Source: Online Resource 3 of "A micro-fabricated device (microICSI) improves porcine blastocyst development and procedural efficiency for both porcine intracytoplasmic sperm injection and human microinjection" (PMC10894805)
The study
The authors inject sperm into in vitro matured pig oocytes by conventional ICSI (C-ICSI), with a suction holding pipette and an injection pipette, or in microICSI, a 3D-printed array in which each oocyte sits in a microwell and is cupped by a hemisphere, with a slot for the injection pipette and no holding pipette. They compare handling and embryo development.

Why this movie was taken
To show polar body orientation and injection of a single oocyte by each method, as an example of mean orientation time. Top row: Conventional ICSI; bottom row: microICSI. Centre: unstained transmitted-light view (10x objective, 2x magnifier; scale bars 100 µm); the injection pipette enters from the left. Left and right: matching camera footage of the operator's hands on the controllers. Yellow numbers beside the hand views count hand adjustments between controllers; each row has its own timer (min:s.ms), starting at zero.

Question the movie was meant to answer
How do the two methods compare in hand movements and time for orienting and injecting one oocyte?

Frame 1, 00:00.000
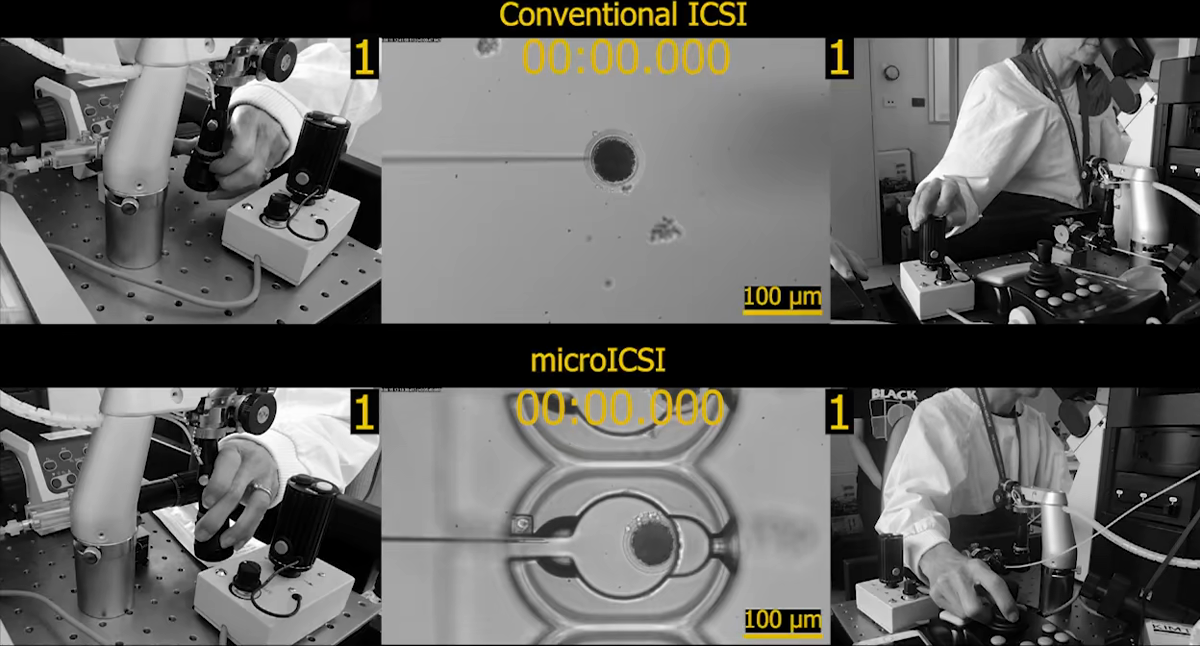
The cells here are in vitro matured pig oocytes. Each has an ooplasm packed with lipid droplets, which makes it dark in transmitted light, inside a clear glycoprotein shell, the zona pellucida. A mature oocyte normally waits in metaphase II, with its spindle just under the membrane near the first polar body. The lipid hides the spindle, so the polar body serves as its landmark, though an imperfect one because it can shift after extrusion. Operators turn the oocyte to keep that region off the needle path, then pierce zona and oolemma to deposit a sperm, bypassing sperm binding and membrane fusion. The zona is tough and the oolemma stretches before it breaks, so the cell needs support opposite the needle; suction provides it in C-ICSI, the hemisphere in microICSI. The movie tests how much handling each requires.

Both oocytes are still uninjected. The conventional one lies free, with the injection pipette at its zona and no holding pipette gripping it; the blurred shadow opposite is probably that pipette, out of focus. The microICSI oocyte already sits toward the hemisphere while the needle waits in the slot, short of the zona. Small bright bodies fringe its ooplasm, but I cannot confidently identify a polar body in either cell. Both hand counts read 1.

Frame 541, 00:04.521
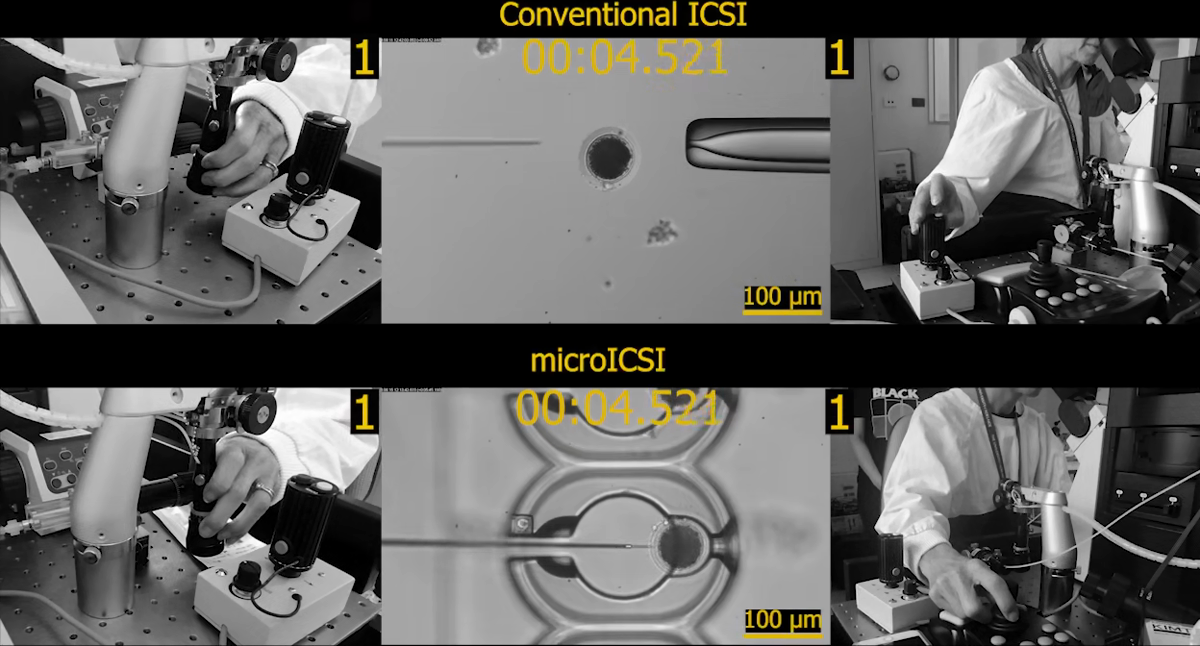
Both oocytes are being positioned, and neither has been injected. The needle has nudged the microICSI oocyte off the mouth of the hemisphere and into it, so the wall now backs the far side of its zona. The needle tip is near the exposed zona, and the ooplasm shows no dent or stretched oolemma that would suggest piercing. A stiff cup should spread the needle's load over much of the zona, whereas suction concentrates its pull at one patch.

The conventional oocyte still lacks that support. The blurred shadow was indeed the holding pipette, which has been lowered into focus but remains clear of the zona. Needle contact apparently rolled this free cell, because a small pale body now shows at the ooplasm's edge on the holding-pipette side. It could be the first polar body, but a fragment or an irregular ooplasm margin would look similar. The needle has since backed away, and all hand counts remain at 1.

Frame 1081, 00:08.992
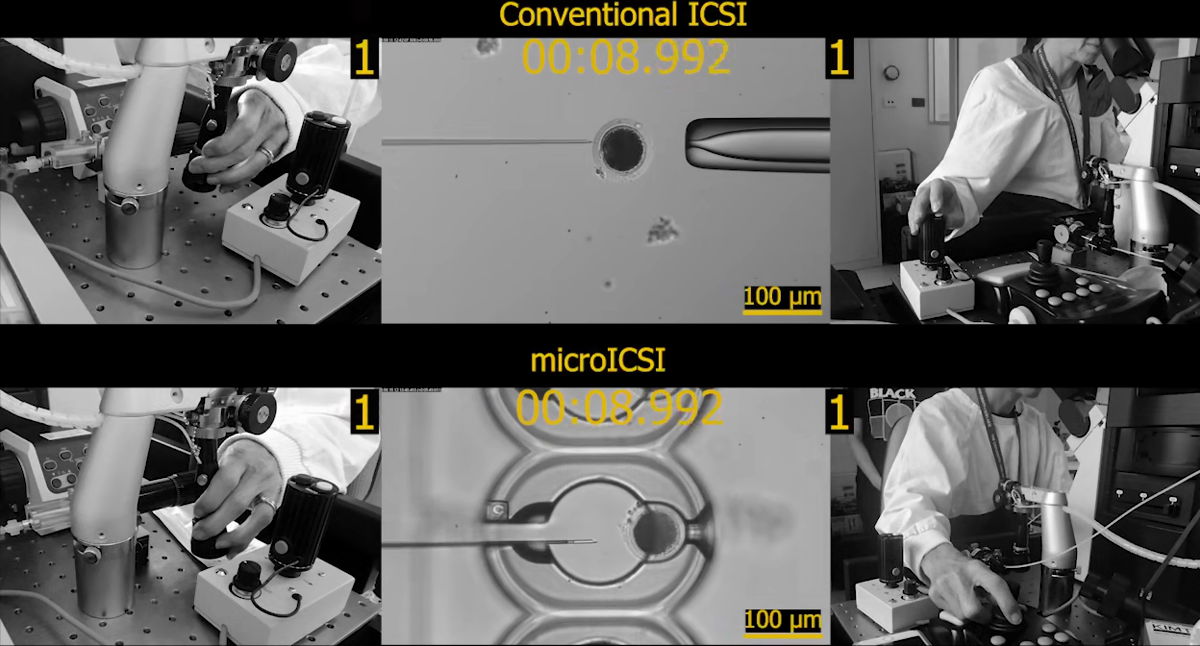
Both oocytes are being turned by glancing needle contacts, and neither has been injected. A push off the cell's centre creates torque. With nothing gripping it, the conventional oocyte also gets pushed about: it ends roughly 15 µm by the scale bar nearer the still-separate holding pipette. That bar reads short. The same wells are about 250 µm across in companion footage but 137 µm here, so distances here should be nearly doubled, which restores a normal pig oocyte of about 140 µm including zona. The pale body seen earlier is no longer clear, and a small pale body now lies inside the zona on the needle-facing side. Either could be the polar body, but I cannot link them.

The microICSI oocyte stays seated while the needle advances and retreats, because the hemisphere blocks translation while probably still letting the zona slide against its wall. Small bodies at the outer zona on the needle-facing side have shifted, suggesting that this cell has rotated. They look more like leftover cumulus cells or debris than a polar body, which would lie inside the zona. Both zonae spring back round and neither ooplasm is dented, so these contacts are orientation, not piercing. All hand counts remain at 1.

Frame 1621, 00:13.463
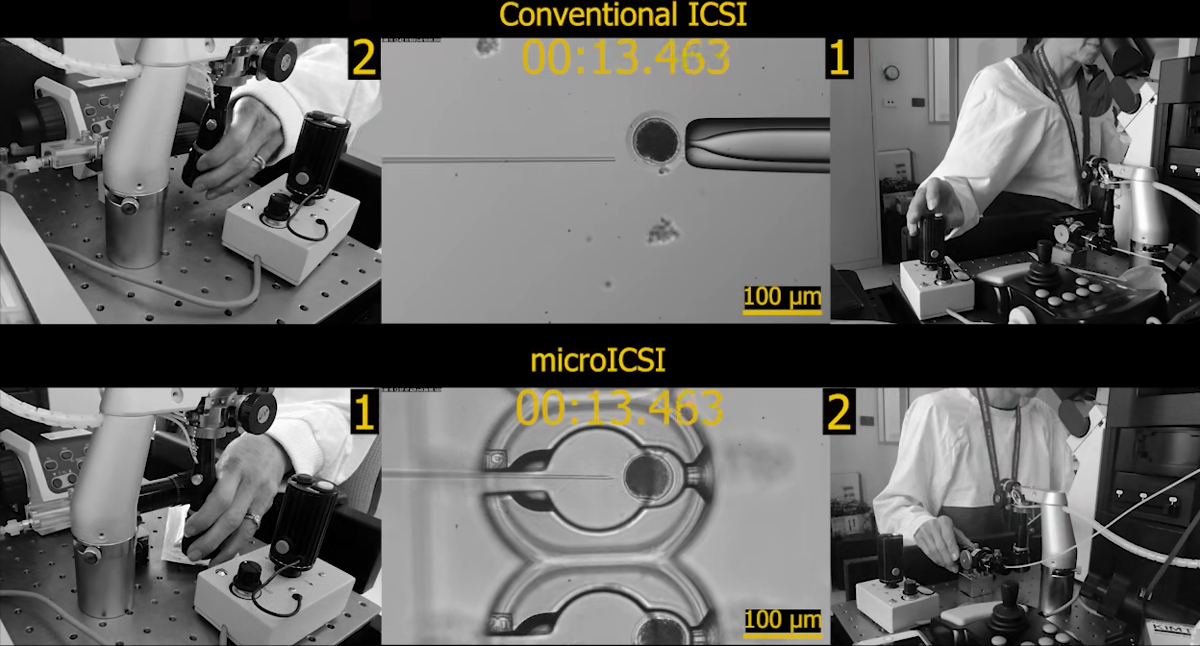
The conventional oocyte has now been turned by the needle and captured by suction. The needle dropped below the midline and pushed along the lower flank, swinging the body stuck to the zona to the underside. A pale body inside the zona swung with it by about the same 60°, from the needle-facing side to the underside, so zona and contents turned together. This inner body is a fair polar body candidate. The needle stopped with a gap left. Near 12.5, while the left hand worked another control, the cell jumped the last 10 µm by the scale bar to the holding pipette in two steps within 0.2 s, turning back about 25°. The needle was still, so suction is the likely pull. Left count 2.

The microICSI oocyte stays cupped, and its needle-facing bodies rolled or washed out of view. Between about 12.0 and 12.9 the film cross-fades to a later clip of the well with the same label, with its neighbour now in view. The recording's own stamp moves on, apparently by tens of minutes, while the timer runs straight through. The oocyte is probably the same one, but rotation cannot be inferred across the cut. Right count 2. Neither ooplasm is indented, so there is still no sign of injection.

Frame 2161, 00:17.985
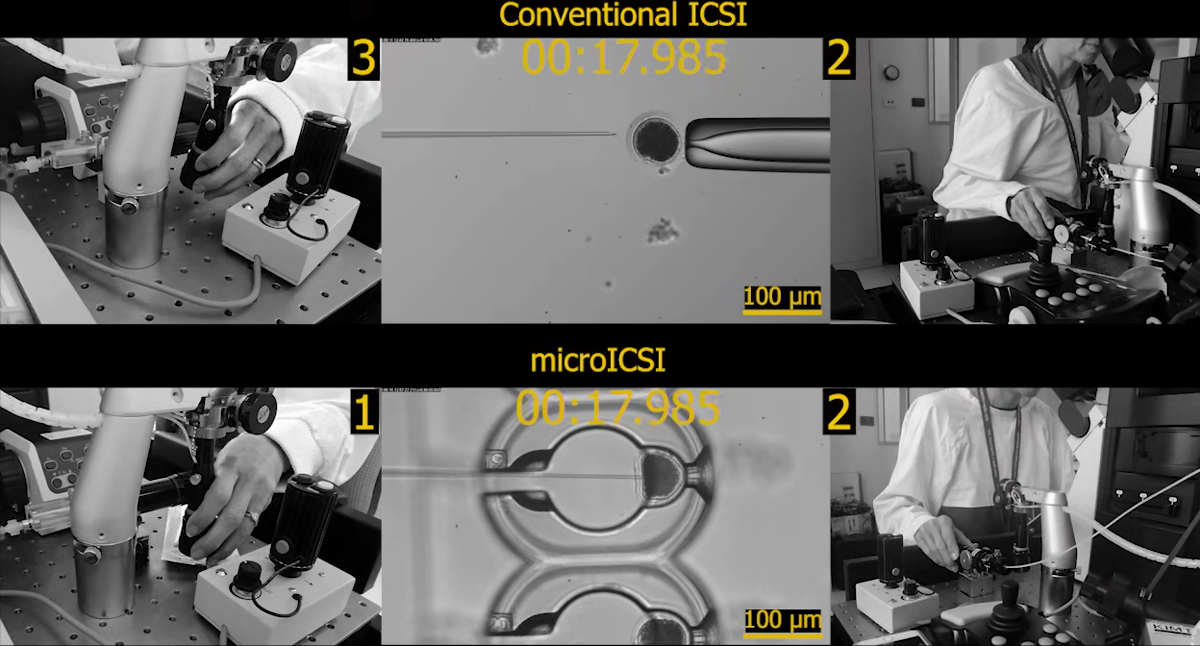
The microICSI oocyte is now taking the injection load. A first push near 14 s seated it in the hemisphere with only slight flattening, and the needle then backed clear. In the second push, over less than a second, the ooplasm has become D-shaped: its width has shrunk by about an eighth, the needle-facing side is flat and the far side follows the cup. Zona and oolemma probably bend together because the needle pushes faster than the zona yields, with the wall supplying the counterforce. Neither zona piercing, oolemma rupture nor sperm release is visible yet. A flattened pale body lies between ooplasm and zona on the underside, away from the needle path. It may be the polar body.

The conventional oocyte stays round and still at the holding pipette, its attached body and the pale body inside its zona fixed on the underside, consistent with suction gripping it. That puts the candidate polar body roughly a quarter turn from the needle path, close to the usual 6 or 12 o'clock placement meant to spare the spindle (PMC12401136). The needle has moved from its lower flank to near its midline but remains outside. The conventional hand counts are now 3 and 2; microICSI's stay at 1 and 2.

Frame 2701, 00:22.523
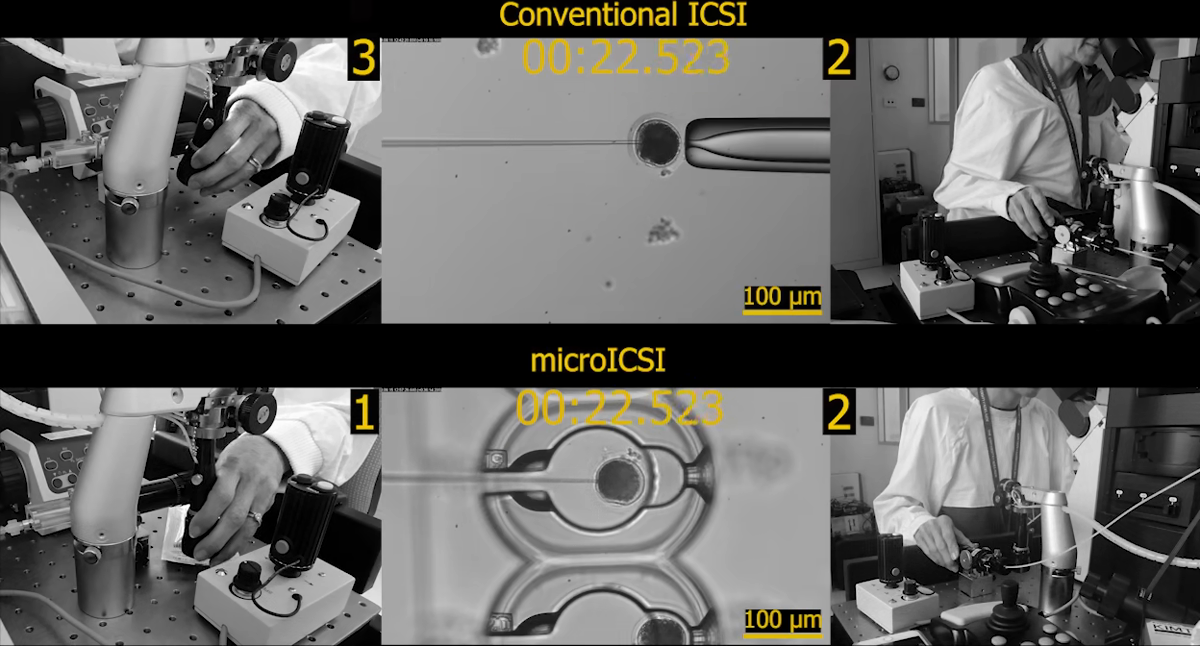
Both zonae have now probably been pierced, each after the same cycle of dent and recoil. The microICSI ooplasm was most flattened just after 18.0 and sprang back mostly within 0.15 s while the needle stayed at or inside its edge. Near 19.5 droplets appeared in the needle lumen, ran back along it and by 20.7 had mostly returned toward the cell. They are probably ooplasmic lipid, drawn out and put back. Drawing cytoplasm into the pipette is a known way of breaking the oolemma (PMC12401136). From about 21.8 the oocyte left the hemisphere with the retracting needle, roughly 45 µm by the scale bar, so the zona probably grips the shaft. The cup resists pushing but, unlike suction, offers little hold against pulling.

The conventional oocyte, held at the holding pipette, flattened against the needle until about 19.7, narrowing by about 15% and growing slightly taller, then rounded up within about 0.25 s with the needle now across the zona into the ooplasm's edge. Suction and cup therefore gave similar backing. A slender dark speck, the size expected of a sperm head, then appeared in the lumen just outside the zona. Neither oolemma rupture nor sperm release is directly visible. Hand counts are unchanged.

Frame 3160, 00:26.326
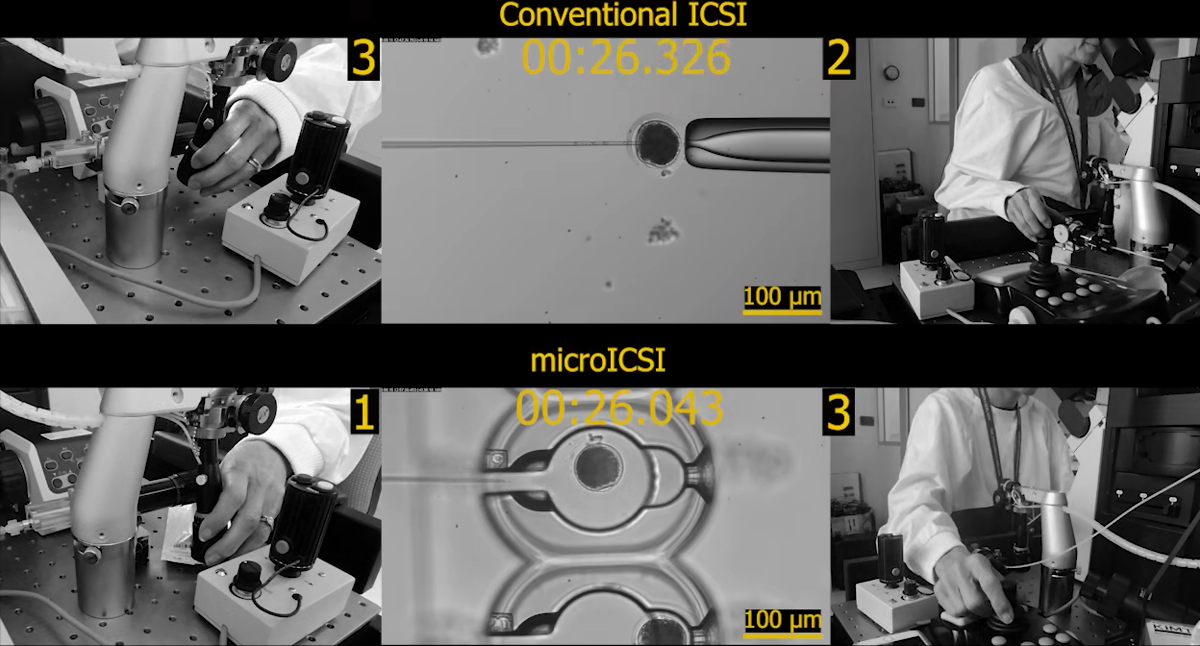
The conventional oocyte is now being sampled by its needle. The dark speck, probably the sperm head, drifted back along the lumen, away from the cell, and was lost near 24.0. A string of droplets then streamed out of the ooplasm's edge, reaching about 80 µm up the lumen by the scale bar by 26.0, before starting back. The tip must therefore be open to the ooplasm, and this gentle suction has probably broken the oolemma, which had stretched without giving way. The cell stays round and still. Counts remain 3 and 2.

The microICSI oocyte is free of the needle, which further supports penetration. It followed the retracting needle roughly 90 µm by the scale bar, across the well to the mouth of the slot, stayed jammed there for more than a second, then snapped back into the well as the needle withdrew. The opening is narrower than the oocyte, so its shoulders probably braced the zona while the shaft slid out: the opposite wall supplies the counterforce the cup lacks. The released cell is round, with no visible leakage of ooplasm, so any wound has probably closed. Sperm delivery and activation remain unproven. Its timer stops at 26.043, with counts of 1 and 3.

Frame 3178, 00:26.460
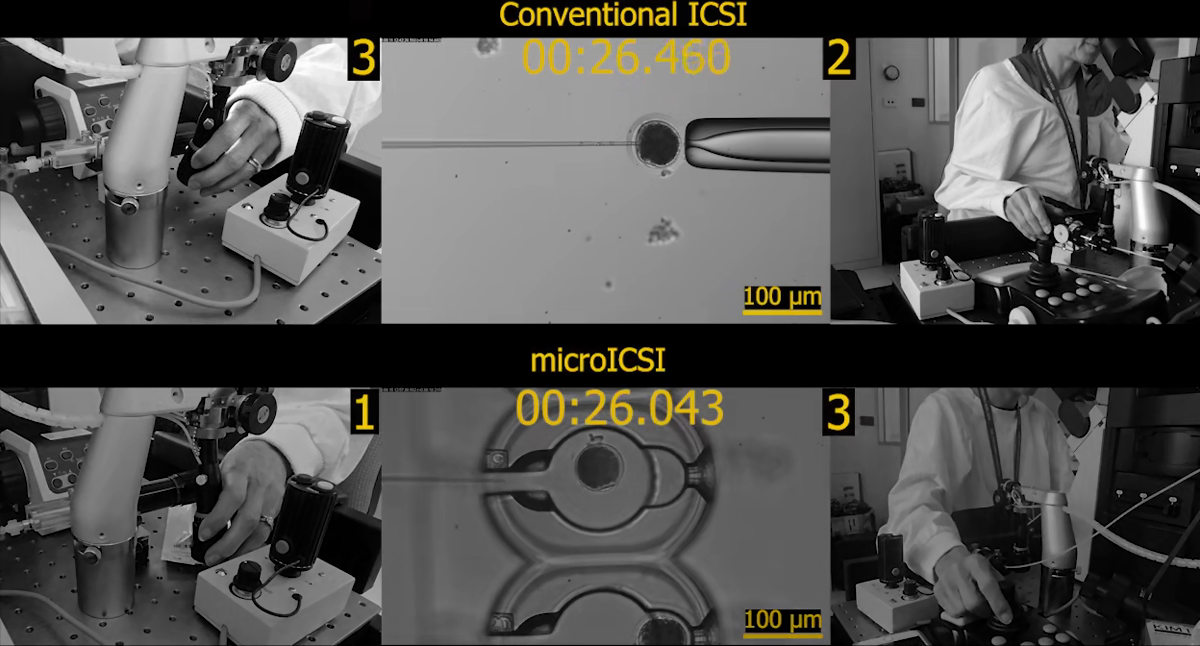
The conventional oocyte is getting its ooplasm back. The droplets in the needle lumen have reversed and moved about 7 µm by the scale bar toward the cell in this 0.13 s, so the operator is now expelling. Fluid passing both ways through the tip fits an opened oolemma. The cell is still held against the holding pipette, its ooplasm round and the body attached to its zona unturned, so the support is resisting both translation and rotation. The sperm follows the droplets if the earlier dark speck was its head, but it is not in view, and release into the ooplasm cannot be seen. The timer is still running, with counts of 3 and 2.

The microICSI oocyte's apparent darkening is an editing fade: the well and hand views dim with it while its timer stays at 26.043. The cell had been still since about 25.6, so its unchanged outline adds no new evidence that the membrane has resealed. Resealing, sperm delivery and activation would have to be judged from later culture, through pronuclei or cleavage.

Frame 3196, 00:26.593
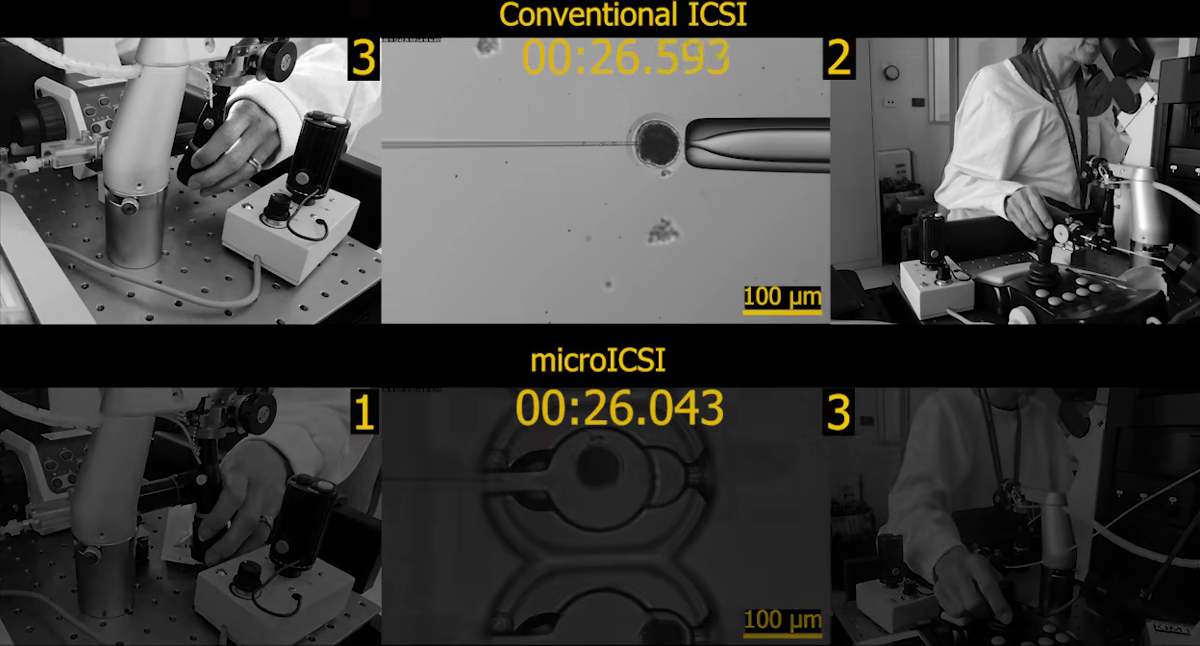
The conventional oocyte continues to receive the droplets that were drawn from it. They advance a further 3 µm or so by the scale bar along the lumen in this 0.13 s, a little slower than before. The ooplasm stays round and undented although the needle reaches its edge. The earlier dent and recoil, followed by droplets moving both ways through the tip, explain this: zona and probably oolemma are already open, so the needle no longer has to push. The attached body is still on the underside, so the cell has not turned. The wound edges cannot be seen, and no sperm is visible in the lumen at this moment. Its timer is still running, now 0.55 s beyond microICSI's finish, with counts of 3 and 2.

The microICSI oocyte's fading outline is only the continuing editing fade, with its timer stopped at 26.043, so it says nothing about lysis or wound healing.

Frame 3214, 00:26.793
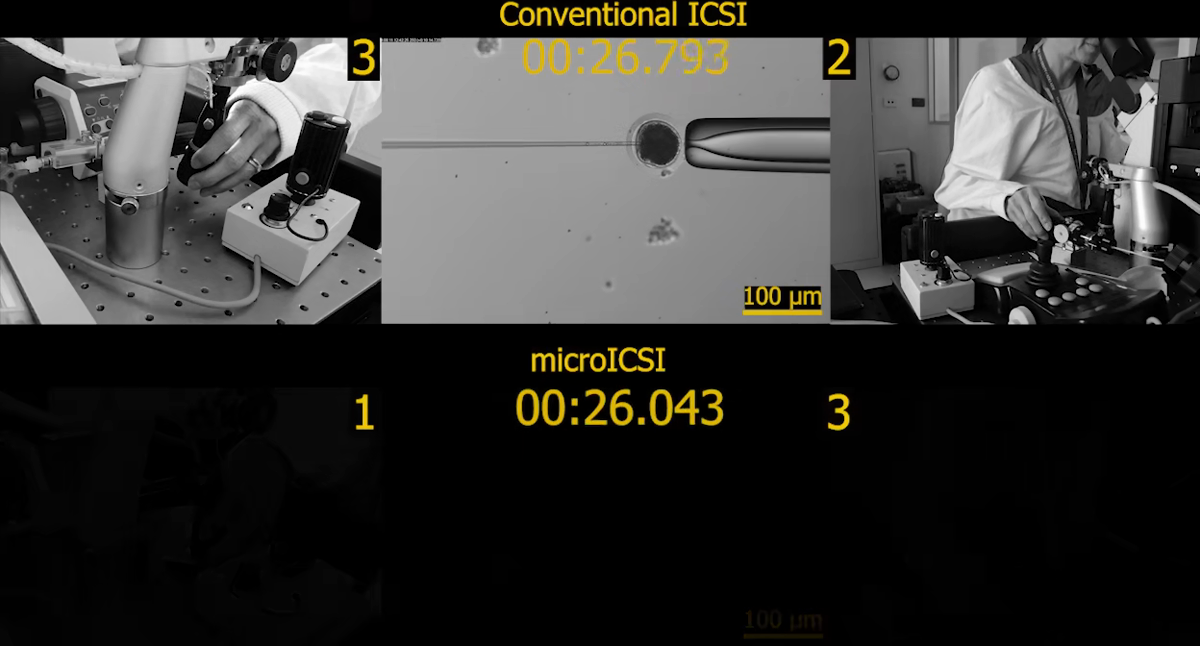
The conventional oocyte holds still while the slow expulsion goes on. The droplets creep another 3 µm or so by the scale bar toward the ooplasm, and the cell neither bulges nor shifts, as expected if it is taking back only a small volume it had lost. Its zona keeps the same outline against the holding pipette, and the attached body remains on the underside. Slow return limits how much carrier fluid enters with the sperm, which is probably why the operator does not hurry. The sperm itself cannot be followed here. The timer now runs 0.75 s past microICSI's finish, with hand counts still at 3 and 2.

The microICSI oocyte has disappeared only because the editing fade is almost complete. Its record ends at 26.043 with counts of 1 and 3, leaving its survival and activation untested here.

